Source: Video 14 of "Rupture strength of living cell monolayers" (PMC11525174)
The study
The authors study the mechanics of epithelial sheets, mostly by stretching suspended monolayers of cultured MDCK cells, and ask what part keratin filaments and the desmosomes that link them between cells play. They also look at a living tissue, the lateral epidermis of Xenopus laevis (frog) embryos.

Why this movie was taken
To compare epidermal cells in control embryos and embryos with less desmoplakin (a desmosomal protein) and keratin 8, while the body axis elongates. Morpholinos (MO) against both were injected at the four-cell stage. Cells express a membrane GFP marker, shown in black on white. Three panels: left, control; middle and right, two dsp-MO+krt8-MO embryos (the right label is printed "krt-MO"). The other words in the labels are the authors' own grading of the embryos. Confocal imaging, one frame every 7.5 min; the caption says 20 frames, the file has 19. No clock is printed. Scale bar 50 µm. The anterior-posterior axis is probably vertical, as in a companion movie, but this is not stated here.

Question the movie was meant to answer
How do the shape and arrangement of epidermal cells change over time in each panel, and do the panels differ?

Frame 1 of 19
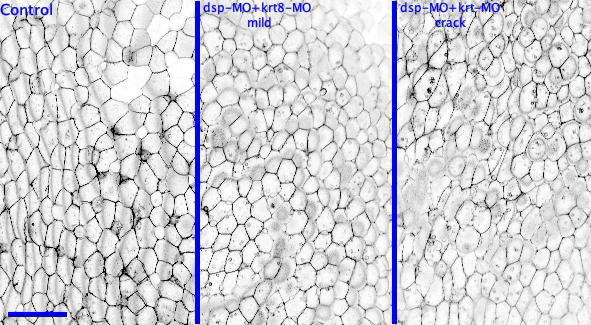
The lateral epidermis of the frog embryo is a living sheet that must stay sealed while the body beneath it lengthens. Its cells adhere through cadherin junctions linked to contractile actomyosin, and through desmosomes, where desmoplakin ties the junction to keratin filaments. In cultured cells desmoplakin bears little tension until the cells are stretched from outside (PMC6290003), so lowering desmoplakin and keratin 8 tests whether the skin needs this network under the embryo's own stretch.

Control cells are already strained or aligned: on one flank they form tall, narrow files with long, fairly straight borders along the probable anterior-posterior axis, grading into broader polygons on the other side. Tiny cells wedged at vertices are probably specialised cells, such as ionocytes, which are known to intercalate from the deeper layer (PMC5483018), and a few nearly blank cells probably express little membrane GFP.

In the mild depleted embryo, cells are more compact and rounded (typical length-to-width ratio about 1.5, against 1.7 in the control) and only loosely aligned, at a slant to the control's axis. In the embryo graded "crack", cells are more varied, with oblique elongated cells beside rounded ones, some holding dense internal membrane spots. I see no clear open gap yet. Differences in stage, region or embryo curvature could also explain these starting shapes, so change over time will be the better test.

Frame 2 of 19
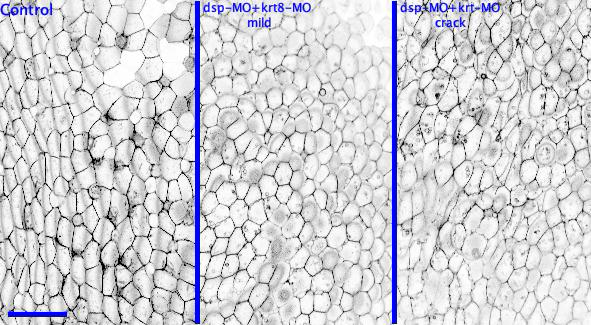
The control epidermis is moving along the probable anterior-posterior axis as a coherent sheet that is already stretching. Cells ahead in the direction of travel advance about 14 µm and those behind about 9 µm, so the tissue lengthens by roughly 2% in 7.5 min and narrows across the files by a similar amount, while nearly every cell keeps the same neighbours. Recognisable small cells at vertices, and the patches of dense membrane, travel with it. This fits skin being drawn out by the elongating body beneath, although slow turning of a curved embryo would look similar and one interval is little to go on.

In the mild depleted embryo, the sheet drifts only 3-4 µm and its cells stay compact. In the "crack" embryo, the sheet drifts about 8 µm, obliquely and mainly sideways, and more dense membrane specks appear in a group of cells on the elongated side. These could be internalised or shed membrane, or simply cells coming into focus. I see no open gap and no clear cell-shape response to depletion yet.

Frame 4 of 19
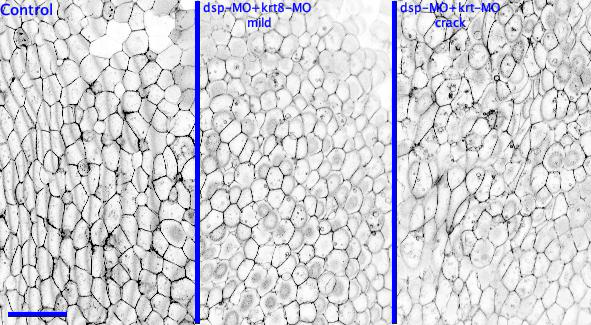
The control epidermis keeps travelling as one connected sheet and goes on stretching. Cells ahead in the direction of travel move about 28 µm in 15 min while those behind move about 17 µm, so the tissue lengthens by roughly 5% along the probable body axis and narrows by about 3% across it. Neighbours mostly stay together, which suggests the elongating body is stretching an intact epithelium, although a turning, curved embryo could add apparent strain.

In the mild embryo, the sheet drifts about 7 µm sideways and itself lengthens by about 2% and narrows by about 3%, yet its cells stay compact. More show membrane-filled central caps, so they are probably domed at their apical surface and crossing the focal plane, though a focus change would look the same.

In the "crack" embryo, the sheet slides about 9 µm sideways and shape becomes more uneven: some cells are squeezed into thin oblique strips with dense borders, probably folded or tilted membrane, beside round cells. One rounded cell and its capped neighbour now show matching domed caps side by side. They were two cells from the start, so this is a change of height or focus rather than a division. No open gap is visible, so the unevenness may reflect local compression rather than rupture.

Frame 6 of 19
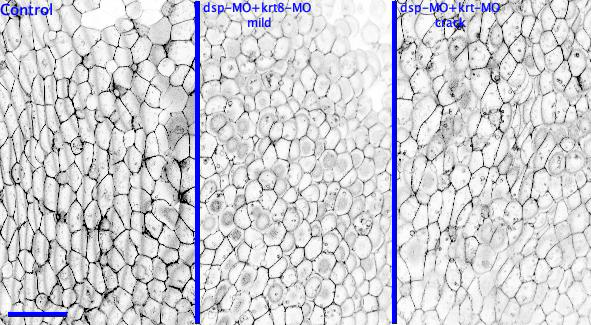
The control epidermis goes on stretching as a connected sheet. Over these 15 min, cells ahead in the direction of travel advance about 24 µm, against about 14 µm for those behind, lengthening the tissue by roughly 5% along the probable body axis and narrowing it by 2-3%. The narrow files persist and most traceable neighbours stay together, so stretch and alignment of existing cells probably contribute more than rearrangement, though embryo curvature could inflate the figure. Densely outlined cells on the broader flank move inward as the sheet slides toward the files.

The mild embryo's sheet drifts about 7 µm further sideways and narrows by about 3%, with little lengthening in this interval. Its cells remain compact, so the sheet's deformation is not yet appearing as elongated cells. Borders converge on one vertex, which has become dense.

In the "crack" embryo, the sheet almost stops drifting but lengthens and narrows by 2-3%. Thin oblique strips persist beside rounded cells, and the adjacent rounded pair now shows a sharp shared border, as expected if both have come up to the focal plane. Cells are hard to follow here, so changing tilt or focus may contribute; no open gap is evident.

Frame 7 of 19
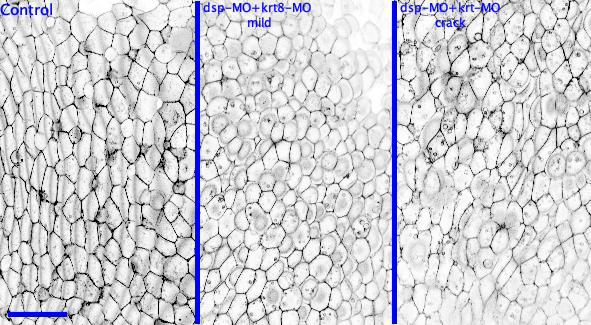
The control epidermis keeps sliding along the probable body axis as an intact sheet, still stretching at the earlier rate. Cells ahead advance about 11 µm and those behind about 7 µm while keeping their borders and neighbours, which lengthens the tissue by nearly 3% in 7.5 min and narrows it by about 2%. Such a change is under half a micrometre in a single cell, so it shows across the sheet rather than in any one outline. On the broader flank, cells that were flat, featureless patches now show sharp outlines, so that part of the skin has probably shifted or flattened into the focal plane.

In the mild embryo, cells stay compact and the sideways drift has stopped, while the sheet still lengthens and narrows by about 1%.

In the "crack" embryo, several membranes now converge on one dense, star-like point among the cells near the middle of the field. A cell shrinking its apex, perhaps before extrusion, a tissue pucker, or a small closing wound could each produce this, and a focus shift could exaggerate it. No open gap is visible, and the rounded pair persists.

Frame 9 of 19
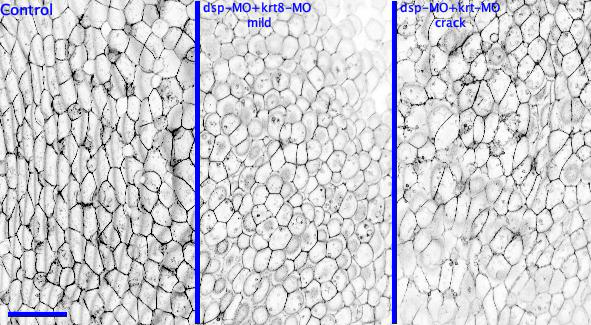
The control epidermis is still being carried and stretched along the probable body axis. Cells ahead advance about 22 µm in 15 min and those behind about 12 µm, lengthening the tissue by nearly 6%, and cells followed from the broader region have become visibly taller and narrower than when the movie began. On the broader flank a rounded cell shows overlapping circular outlines, suggesting two cells at different depths, such as an intercalating or rounded-up cell. On the same flank, a dense, straight membrane line has appeared parallel to the axis. The sheet is probably buckling or tilting there as it narrows, although this flank is also moving into focus. The files remain continuous.

The mild embryo's sheet drifts about 6 µm sideways, now back the opposite way, yet keeps lengthening and narrowing by 2-3%. Strain that persists through a reversal is harder to blame on steady turning. Its cells stay compact, and the dense vertex remains.

In the "crack" embryo, the sheet moves about 13 µm sideways and carries the star-like point with it as the point softens. It leaves no hole, so a pucker now seems likelier than a wound, though extrusion or focus change remains possible. Large rounded cells next to narrow ones and dense membrane clumps show that deformation is still patchy, without visible rupture.

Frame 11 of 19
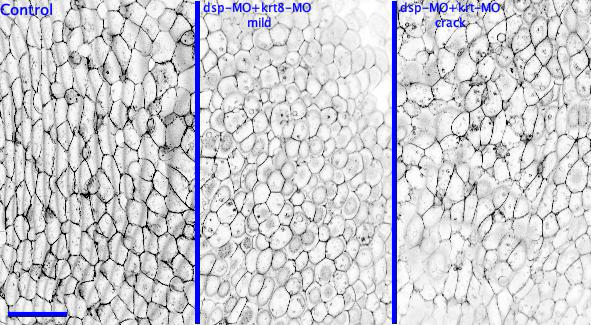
The control epidermis is still being drawn out along the probable body axis, but the sheet slows from about 8 to about 5 µm per 7.5 min at the start of this interval. Cells ahead in the direction of travel advance about 15 µm, those in the middle about 10 µm and those behind about 6-7 µm, so the tissue lengthens by roughly 4% while the files stay continuous. Curvature could inflate this value. The dense, straight line on the broader flank gives way first to rounded cell borders and then to a featureless facet, so it was probably a transient fold or tilt rather than a stable boundary.

The mild embryo's sheet lengthens almost as much, by nearly 4%, and narrows by about 2%, but its cells stay compact. Cells must therefore be shifting past each other, being added, or changing shape with depth; no single neighbour exchange can be followed. More show speckled caps, probably apical surfaces entering focus, and the dense vertex fades.

In the "crack" embryo, tapered, obliquely elongated cells persist beside rounded ones. Dense membrane gathers briefly around one area and then disperses, and a small rosette of specks remains, perhaps shed or internalised membrane. Borders fade in one part of the sheet, more likely from loss of focus than cell loss, and I see no clear gap.

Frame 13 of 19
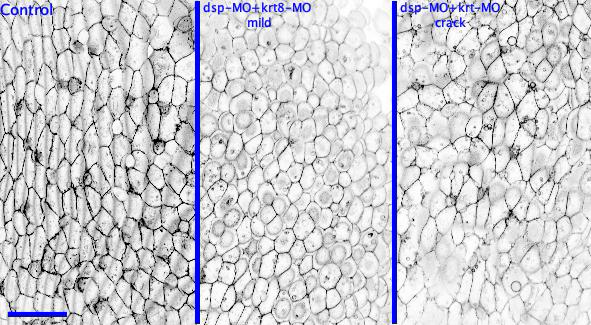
The control epidermis goes on lengthening along the probable body axis and narrowing across it, while its travel slows further. Cells ahead advance about 10 µm in 15 min and those behind about 4 µm, so the tissue lengthens by roughly 4%, while the broader flank moves 4-5 µm inward toward the files, with no obvious break. On that flank a dense axial line reforms beside a small, densely outlined round cell. A fold or tilt may therefore recur there, or a tall, narrow cell or a cell rounding up may sit there.

In the mild embryo, borders converge again on the vertex that was dense earlier. It darkens into a star and then shrinks, still between the same cells, so it is probably a lasting pucker or multicellular vertex that passes in and out of the focal plane. The sheet lengthens by about 3% around it while its cells stay compact.

The "crack" sheet drifts about 10 µm sideways, rosette and specks included. Large rounded cells sharpen where membrane was cluttered, so earlier crowding was partly a focus effect. No gap is visible.

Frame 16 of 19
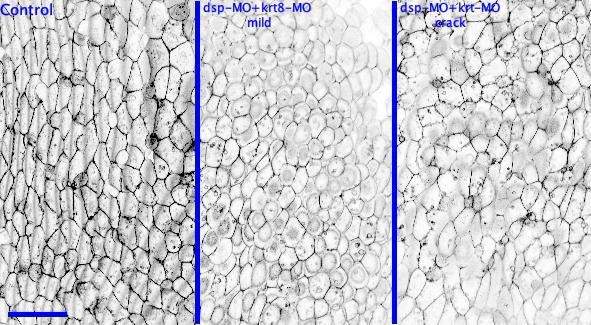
The control epidermis has nearly stopped advancing along the probable body axis, but it keeps stretching. Over 22 min, cells ahead still move 5-8 µm, those in the middle about 3 µm, and those behind hardly move, so the tissue lengthens by about 4% and narrows by about the same. The broader flank shifts about 5 µm inward, and the narrow files stay continuous. Travel and strain have therefore partly separated, as expected if the underlying body still elongates and narrows the skin, though embryo turning or curvature could contribute. The dense axial line on that flank passes through featureless facets and sharpens again beside the same dense round cell, favouring a recurring fold or tilt.

The mild embryo's sheet reverses its sideways drift once more, by about 5 µm, and lengthens by about 3%, while its cells stay compact. The star-like vertex persists, with domed caps rising beside it, which fits a pucker among cells of shifting depth.

In the "crack" embryo, rings and specks drift about 5 µm per 7.5 min, but cell outlines change too fast to trace neighbours. Membrane-filled domes replace sharp borders, suggesting an uneven sheet crossing the focal plane, with no clear gap.

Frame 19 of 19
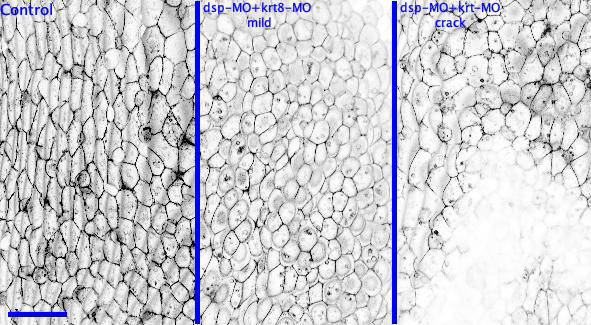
The "crack" embryo's epidermis changes abruptly. Its sideways drift more than doubles, from about 5 to 9-13 µm per 7.5 min, and on the second of these steps a pale area opens in a sheet whose borders had been continuous. It grows to at least 110 µm across and 150 µm long, running out of the field. The graded label makes a tear exposing deeper cells plausible. But faint polygons, thin strips and specks inside the area keep moving at the same speed as the cells around it, the bordering cells stay rounded, and no edge recoils. A buckled sheet sinking below the focal plane would look the same, so rupture is possible but unproven here.

The mild embryo shows why caution is needed: its pale corner fills as the sheet drifts about 15 µm sideways and cells there come into focus. This sheet also lengthens by about 5% and narrows by about 6%, while its cells stay compact.

The control epidermis remains continuous in aligned files and lengthens by about 5% in 22 min, with cells ahead advancing 6-9 µm and the middle barely moving. Across the movie all three sheets lengthen and narrow, the control most, but only control cells clearly become more elongated. This fits keratin and desmoplakin helping the sheet carry stretch in its cells, but stage, region and curvature could also contribute.

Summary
The frog epidermis must stay sealed while the body beneath it elongates. Cadherin junctions hold its cells together, and desmosomes couple their keratin networks; in other epithelia this network bears load mainly under large stretch (PMC13558057).

In the control, aligned cells slid along the probable body axis as one connected sheet, fastest in the first hour (8-12 µm per 7.5 min) and almost stopping by 112 min. The sheet lengthened by 2-3% per 7.5 min in the first hour and by 1.3-2% later, and narrowed by about 1.5%. This adds up to roughly 45% longer and 25% narrower over 135 min, although embryo curvature may inflate these values. Cells followed with the tissue stretched too: their typical axial-to-transverse ratio rose from about 1.5 to 2.2.

In the mild depleted embryo, the sheet drifted back and forth. It also lengthened by about 20% and narrowed by about 20%, yet its cells stayed compact (ratio about 1.3 throughout).

In the "crack" embryo, rounded cells sat beside oblique, narrow ones, with puckers and membrane specks. The sheet lengthened at about half the control's rate, without a lasting rise in cell elongation. Between 112 and 135 min its sideways drift more than doubled and a pale area more than 110 µm across opened, by rupture or by the sheet dropping out of focus.

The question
The panels differ, but the movie answers only partly. Control cells form narrow axial files at 0 min (frame 1), and cells that begin as broader polygons elongate as the sheet stretches (frames 1-19). Mild depleted cells are compact and loosely, obliquely aligned at the start and remain so (frames 1-19), although their sheet extends. "Crack" cells are uneven and obliquely elongated in places (frames 4-13), before the pale area appears (frames 18-19).

The control files were already aligned at the start, so the movie shows alignment spreading but not its origin. One embryo per condition, with unknown matching of stage and region and shifting focus, cannot establish that depletion causes the differences. In the authors' wider movie of one embryo, a flank with elongated cells stretches about as fast as this control, and a more central region about half as fast along the axis, so region alone could matter. Rupture is plausible but unproven.

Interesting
First, control stretch continues after the sheet nearly stops travelling (frames 13-19), and the mild sheet extends whichever way it drifts. Skin strain is therefore partly separate from bulk transport by the body. Confidence is moderate; tracking cells on a reconstructed 3D surface, with deeper tissue labelled, would test this.

Second, the mild sheet extends without its cells elongating. Its cells may exchange neighbours, be joined by others, or relax their shape, perhaps because weaker keratin coupling lets them round up. Many also show membrane-filled or speckled caps (frames 4-19), so doming cut at different depths could hide elongation. Confidence is moderate for the mismatch and low for its cause; cross-sections and neighbour tracking in stage-matched embryos, with morpholino-resistant rescue, would separate these.

Third, membrane specks and rings cluster in the "crack" embryo, some moving with the sheet (frames 9-13), and some occur in the mild one. They could be internalised junction membrane, shed fragments or dying cells. I am fairly sure they exist, but not of their origin; imaging desmosomal cadherin, endosome and cell-death markers together, and counting specks before any gap, would test whether they predict failure.

